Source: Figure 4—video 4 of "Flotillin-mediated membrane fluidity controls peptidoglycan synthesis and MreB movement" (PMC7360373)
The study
The authors ask what bacterial flotillins (FloA and FloT), membrane proteins, do in this rod-shaped bacterium. They compare strains with and without flotillins in rich medium (LB), minimal medium (SMM) and LB with the membrane fluidiser benzyl alcohol, looking at cell wall synthesis, membrane properties and the cytoskeletal protein MreB.

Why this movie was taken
It is one of six MreB movies, covering two strains in three growth conditions. This one shows strain 4076, which lacks both flotillins (ΔfloAT), growing exponentially in SMM at 37 °C. The native mreB gene is deleted; the cells make MreB fused to the red fluorescent protein mRFPruby, induced with xylose. The single grey channel is mRFPruby-MreB, excited at 561 nm and imaged by TIRF, which lights only the part of the cell close to the glass. Frames are 1 s apart for 30 s (the caption also gives a 2 s exposure, which does not fit with this). Playback is 15 fps. No scale bar or clock is visible.

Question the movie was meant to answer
How is MreB distributed in these cells, and do its patches move, in what direction and how fast?

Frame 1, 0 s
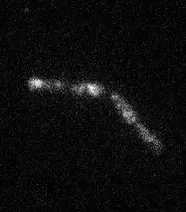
MreB, the bacterial actin homologue, organises sidewall growth in this rod-shaped bacterium. Its short filaments bind the inner face of the membrane and associate with the elongation machinery, including the glycan polymerase RodA and the transpeptidases PBP2A and PbpH. In other work, patches travel around the cell circumference, roughly across the long axis, at tens of nanometres per second; wall synthesis drives them, and treadmilling does not. Because the complex sits in the membrane, its movement could depend on membrane fluidity, which flotillins may influence. Here both flotillins are missing and the cells grow in minimal medium, so the movie tests whether MreB still forms moving patches under these conditions.

At the start, mRFPruby-MreB is unevenly distributed along a bent chain of rods. One arm concentrates it in two strong patches, one at the free end and one near the bend, with weaker signal between. The other arm carries a dimmer, grainier distribution, broken by a dip about halfway that is probably a boundary between cells, although no membrane marker confirms this. The bright patches may be clustered filaments, but membrane lying closer to the glass would also look brighter in TIRF. One frame cannot show motion.

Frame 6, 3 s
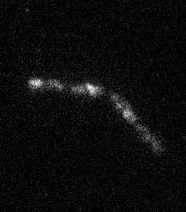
MreB keeps its overall arrangement for these three seconds while dimming almost everywhere, by about 14% over the whole chain. The strong accumulations at the free end and beside the bend both stay in place, so neither is travelling quickly along the cell. Within the patch beside the bend, the flanks dim more than the brightest part, which therefore looks more compact, but its peak does not shift clearly toward either side. At tens of nanometres per second filaments would cover only about 0.1 µm in this time, below the resolution limit, and each frame blends about four seconds of signal, so abrupt changes would look gradual.

In the dimmer arm, MreB next to the midway dip holds its peak, while the outermost segment loses about a quarter of its signal, faster than the rest of the chain. Bleaching probably causes the general loss; the faster loss in that segment could come from filaments leaving the thin TIRF layer or a small change in its distance from the glass. The dip itself persists, as does a second one midway along the brighter arm. Their stability fits cell boundaries better than chance gaps between moving filaments.

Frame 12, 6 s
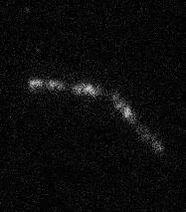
MreB loses some of its concentration in the two strongest patches while keeping the same layout along the cells. Beside the bend, the peak that had sat toward the outer side of the cell weakens steadily and moves across the midline toward the inner side of the bend. It also shifts by a similar small amount toward the free end, because the bend-side half of the patch fades while the other half holds. Filaments moving around the circumference could produce the shift across the cell, but fading of one cluster beside a steadier one would look much the same, and the displacement is too small to give a speed.

The free-end patch also dims, while the MreB cluster next to it becomes stronger, so bleaching alone does not explain the change. In the outermost segment, the tip holds its MreB while the rest of the segment loses about a third, so the loss there is local and not a uniform fading. Next to the midway dip, the MreB cluster stays in place, as do the presumed cell boundaries. Without flotillins, MreB patches are therefore changing locally, but none has yet made a clear crossing of the cell.

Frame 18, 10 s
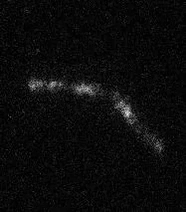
MreB at the free end changes sides: signal on the outer side of the cell fades while signal on the inner side holds, so the centre of the patch moves from outside the midline to about the midline. This runs across the long axis, but one cluster fading beside another would give the same result, so it is not yet a track. The patch as a whole dims further, while the cluster next to it draws into a more compact spot.

Beside the bend, the half of the patch nearest the bend loses about a third of its signal from 6 to 10 s, leaving the rest flatter and centred toward the free end. Circumferential movement would not carry a patch lengthwise, so this is more likely unequal loss from neighbouring, unresolved filaments: some may have rotated out of the thin TIRF layer, detached or bleached. In the other arm, the cluster beside the midway dip holds its position and is now the brightest in the chain, which argues against uniform bleaching or focus loss. Signal just beyond that dip thins, while the tip keeps its MreB. Patches are thus changing at different rates, and no speed can be given.

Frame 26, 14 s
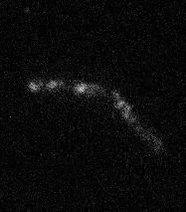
MreB is being redistributed between neighbouring sites, with some patches strengthening while others weaken. Beside the bend, the bend-side half of the patch fades to its lowest level, but the other half gathers into a compact focus, reversing its earlier flattening. In the weak bend-side half, the remaining signal on the inner side gives way by 14 s to faint new MreB at the outer side. The free-end patch condenses well to the inner side of the cell, the opposite edge from where it began. Filaments rotating into the thin TIRF layer, or several coming to overlap, could produce such foci; assembly in place is also possible.

In the other arm, MreB beside the midway dip loses about half its peak, leaving a more even band weighted slightly toward the bend, and the tip dims too. This opposite behaviour rules out uniform bleaching as the sole cause, although a slight tilt of the chain could contribute. The midway dip becomes less distinct because MreB on both sides of it has dimmed, not because signal fills it, so it can still be a cell boundary; the dip in the brighter arm also persists. No patch can yet be followed from one side of a cell to the other, so speed remains unmeasured.

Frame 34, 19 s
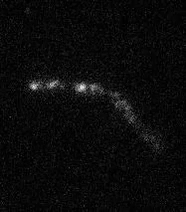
MreB beside the bend resolves into two neighbouring foci over these five seconds. The focus toward the free end stays in place along the cell and becomes rounder, while the bend-side half stops fading, regains about a fifth of its signal and gathers into a weaker spot near the outer side of the cell, with a narrow dip between them. This supports my earlier guess that the broad patch held several unresolved filaments or clusters, each gaining and losing signal separately. New filaments may have rotated into the TIRF layer or assembled there.

The brighter focus shifts slightly across the cell toward its outer side, but the free-end focus and the cluster beside it shift the same way by a similar small amount, so slight movement of the chain could explain them all.

MreB in the other arm spreads more evenly and dims, including at the tip. The gap at the bend fills in slightly but remains much darker than the MreB on either side; the dip in the brighter arm remains. Without flotillins, MreB foci still rearrange locally within seconds, but no track yields a speed.

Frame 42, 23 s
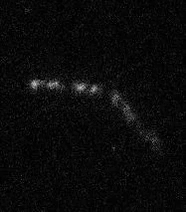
MreB foci at two sites move steadily across the cell width in opposite directions. The free-end focus, which had sat toward the inner side, crosses the midline to the outer side at an even pace. The weaker bend-side focus tightens into a compact spot and moves from the outer side to the midline, toward the inner side. Each covers roughly a fifth of the visible width. The two clusters between them barely move, so a simple slide of the whole chain cannot explain this, although a slight pivot of the end cell could add to the free-end shift. Opposite movements across the width fit the circumferential motion known for MreB, but neither focus has yet gone from edge to edge.

The brighter of the two foci beside the bend loses its peak and spreads while its neighbour sharpens, so bleaching alone cannot explain both. Separate filament clusters rotating into and out of the TIRF layer, or gaining and losing overlap, probably can.

In the dimmer arm, MreB gathers next to the bend as the faint signal in the gap there disappears, so that gap could be a cell boundary.

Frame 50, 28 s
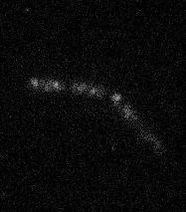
MreB at two sites carries on across the cell in the directions already under way. The free-end focus travels on to the outer side as it fades, and the bend-side focus passes the midline and reaches the inner side. Since about 19 s each has crossed roughly 40% of the visible width while hardly moving along the cell, as filaments moving around the circumference should. A small pivot of the end cell may contribute, but the faint outline of that cell shifts much less than its focus. Without flotillins and in minimal medium, MreB can therefore still move across the cell, although no scale is shown to turn this directly into a speed.

MreB also gathers into a new compact focus in the dimmer arm, at the end next to the bend. It builds up in place over about five seconds, from an elongated patch to one of the brightest spots in the chain, and a weaker stretch separates it from the next cluster. Filaments rotating into the TIRF layer, or converging and overlapping there, are likelier than lengthwise transport, since nothing is seen moving toward it along the cell. The cluster next to the free end sharpens on its bend-facing side while both foci on the other side of the bend lose strength; bleaching probably adds to that dimming.

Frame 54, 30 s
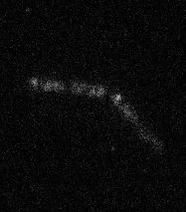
MreB keeps rearranging locally up to the end of the movie. On the brighter side of the bend, new MreB appears on the bend-facing side of the compact focus, turning that spot into a broader patch, while the other half of the segment dims. A filament moving at typical speeds would cover only about 0.1 µm in two seconds, so filaments entering the TIRF layer or assembling there explain this better than transport along the cell. Because each frame blends about four seconds, the arrival may have been more abrupt than it looks. In the cluster next to the free end, the recently sharpened peak spreads out again, so it was short-lived, while the free-end focus stays at the outer side.

The new focus across the bend persists, with its peak slightly nearer the outer side, a shift too small to count as a track. The dark gap at the bend also holds, which fits a cell boundary.

Over 30 s, MreB in these flotillin-less cells forms discrete, changing patches in minimal medium, and two of them moved across the cell in opposite directions. A firm speed needs a scale and more tracks, and any flotillin effect needs the matching wild-type movie.

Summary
MreB filaments bind the inner membrane face and guide sidewall synthesis, which in other work drives them around the circumference at tens of nanometres per second. In these cells, without flotillins and in minimal medium, MreB forms discrete patches along a bent chain; some move across the cell, and others form or fade in place.

At 0 s, MreB is strongest at the free end and beside the bend. By 6 s both peaks have weakened and the outermost segment has lost about 40%, while the cluster beside the free end and the one beside the midway dip hold or gain. By 14 s, MreB has gathered in the free-end-facing half of the patch beside the bend while the other half faded, and the free-end patch has changed from the outer to the inner side of its cell. By 23 s the bend-side half holds its own focus. By 28 s that focus and the free-end focus have moved across the cell in opposite directions, and a new focus has formed across the bend; by 30 s the patch beside the bend has broadened. Total signal falls to about 45%, as in the wild-type movie in the same medium, which fell to about half, so bleaching explains the general dimming but not the opposite changes of neighbouring patches.

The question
The movie answers this partly. Distribution is clear: MreB is patchy and uneven in every frame, with persistent dips that are probably cell boundaries. No focus visibly travels far along a cell. Two foci do move across it. The free-end focus lies toward the inner side at 14 to 19 s and toward the outer side at 28 s. The bend-side focus goes from the outer to the inner side over the same seconds, while the clusters between them barely shift. That fits circumferential motion in both directions. A slight pivot of the end cell may add to the first, but the cell outline moves much less than the focus. Each covers about 40% of the visible width in roughly nine seconds. If the compact spots are close to the diffraction limit of about 0.3 µm (PMC6355991), this is very roughly 20 to 40 nm/s, an estimate from two tracks without a scale bar. The other patches mostly fade or appear in place; in other work only about a third of B. subtilis MreB patches show directed motion (PMC5467245). Each image blends about four seconds, so faster events are blurred. Wild-type MreB in the matching movie also shifts across the cell, so the type of motion looks alike, but one field per strain cannot show a difference in speed.

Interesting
1. MreB returns to the same place: the bend-side site is bright at 0 s, weak at 14 s and focused again at 23 s. Both times its signal shifts from the outer toward the inner side, so successive filaments may cross there in the same direction, or one may reappear. Confidence is low with one example; longer kymographs compared with randomised patch positions would test it.

2. The outermost segment differs from the others: its MreB stays grainy and falls to about a third of its starting signal, against about half elsewhere, while the segment beside it holds the brightest cluster in the chain at 10 s. Cells in one chain may differ in xylose-induced expression or growth, or simply lie at different heights. I am fairly sure of the difference but not its cause. Epifluorescence with a membrane dye, and MreB expressed from its native promoter, would separate these.

3. MreB gathers on both sides of the gap at the bend by 30 s. If this is a division site, elongation complexes may be active close to it. Confidence is low, because neither a septum nor wall synthesis is labelled; imaging MreB with FtsZ and a fluorescent D-amino acid would test it.

